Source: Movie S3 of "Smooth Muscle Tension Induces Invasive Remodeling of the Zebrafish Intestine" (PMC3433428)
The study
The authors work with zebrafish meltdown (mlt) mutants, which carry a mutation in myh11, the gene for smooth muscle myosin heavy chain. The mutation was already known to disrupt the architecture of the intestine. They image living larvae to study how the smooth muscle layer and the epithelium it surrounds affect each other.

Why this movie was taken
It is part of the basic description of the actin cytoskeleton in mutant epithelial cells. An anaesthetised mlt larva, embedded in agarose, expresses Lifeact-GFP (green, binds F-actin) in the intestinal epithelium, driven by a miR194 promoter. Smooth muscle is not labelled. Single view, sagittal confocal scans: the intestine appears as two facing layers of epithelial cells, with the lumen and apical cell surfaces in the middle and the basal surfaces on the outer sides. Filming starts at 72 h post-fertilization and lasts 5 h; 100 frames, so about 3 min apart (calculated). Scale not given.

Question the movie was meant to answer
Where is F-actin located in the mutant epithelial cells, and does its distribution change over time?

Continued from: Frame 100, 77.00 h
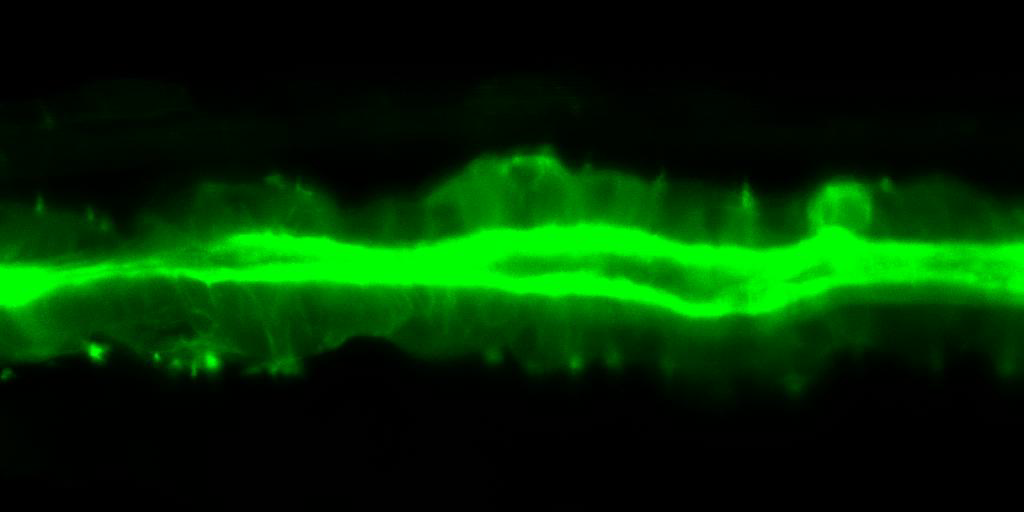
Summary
The gut epithelium is a polarised tube: F-actin supports the apical microvilli, terminal web and junctions, while the basal side meets matrix and smooth muscle. In *mlt* larvae, unregulated muscle myosin produces slow tonic contraction that loads that basal side [PMC4892660]. At 72.00 h, Lifeact-GFP is strongly apical, faint along lateral cortices and weak basally. Uncertain basal spots sharpen into short streaks by 72.51 h, and foci occupy several sites in both layers by 73.82 h. A knob projects from one basal margin at about 74.93 h, grows into a rounded bulb by 75.69 h, and merges into a basal actin arch by about 76.24 h, while neighbouring foci persist. By 77.00 h, bright basal puncta are widespread, although the apical belts still dominate. Cells also round up against the apical band, and one divides at 76.65 h. Apical folds form and relax throughout, and the facing belts separate at about 76.80 h, then partly converge. Companion *mlt* recordings report no muscle contraction at 72 h but tonic contraction by 76 h, so load could drive later shape changes; muscle is unlabelled here, and tilt or focal drift contributes.

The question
F-actin remains mainly apical, with a thinner lateral cortex, but its distribution does change: cells gain discrete basal foci that appear, persist or disappear locally. Bright spots near the two basal margins rise from about 2 per frame in the first half hour to about 25 in the last. A wild-type larva filmed from 74 h keeps plain basal margins, with at most about 2 such spots, although its overall signal brightens as well. Compare 72.00 h with the foci at 73.82 h, the bulb and row of puncta at 75.79 h, and the puncta at 77.00 h. The movie answers the question clearly for location and for the gain of basal foci. One drifting plane and a saturated apical signal prevent measurement of redistribution from apex to base. One wild-type larva supports, but does not prove, that the foci are mutant-specific. Without a matrix marker invasion is not shown; in related *mlt*/S237Y larvae such protrusions cross basement-membrane gaps [PMC4892660].

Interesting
1. Basal structures differ in lifetime: the bulb lasts roughly 1.3 h and stays linked to the margin by actin at its start and end, while the compact focus beside it outlasts it. They may be different structures, such as blebs and invadopodia-like protrusions. Confidence is moderate. Fast z-stacks with membrane, laminin and cortactin or Tks5 markers would distinguish them.

2. Cells round up under the apical band several times, and at 76.65 h one splits into two outlines around an actin knot, followed by an apical cusp and a shared border. Division is the likely reading, with high confidence for that cell and low to moderate for the others. Apical rings also occur in the wild-type larva, so rounding is not a mutant feature. Basal foci lie beneath two of these sites, which may be chance. Histone and membrane reporters would test whether division and basal protrusion are linked.

3. Several foci lie at bulge crests, beside the notch or near the basal ends of cell boundaries, so local curvature or tension may favour actin assembly there. Confidence is low to moderate, because cell boundaries enter and leave focus. Mapping foci against curvature and labelled muscle, before and after relaxing the muscle or cutting it locally with a laser, would test this.

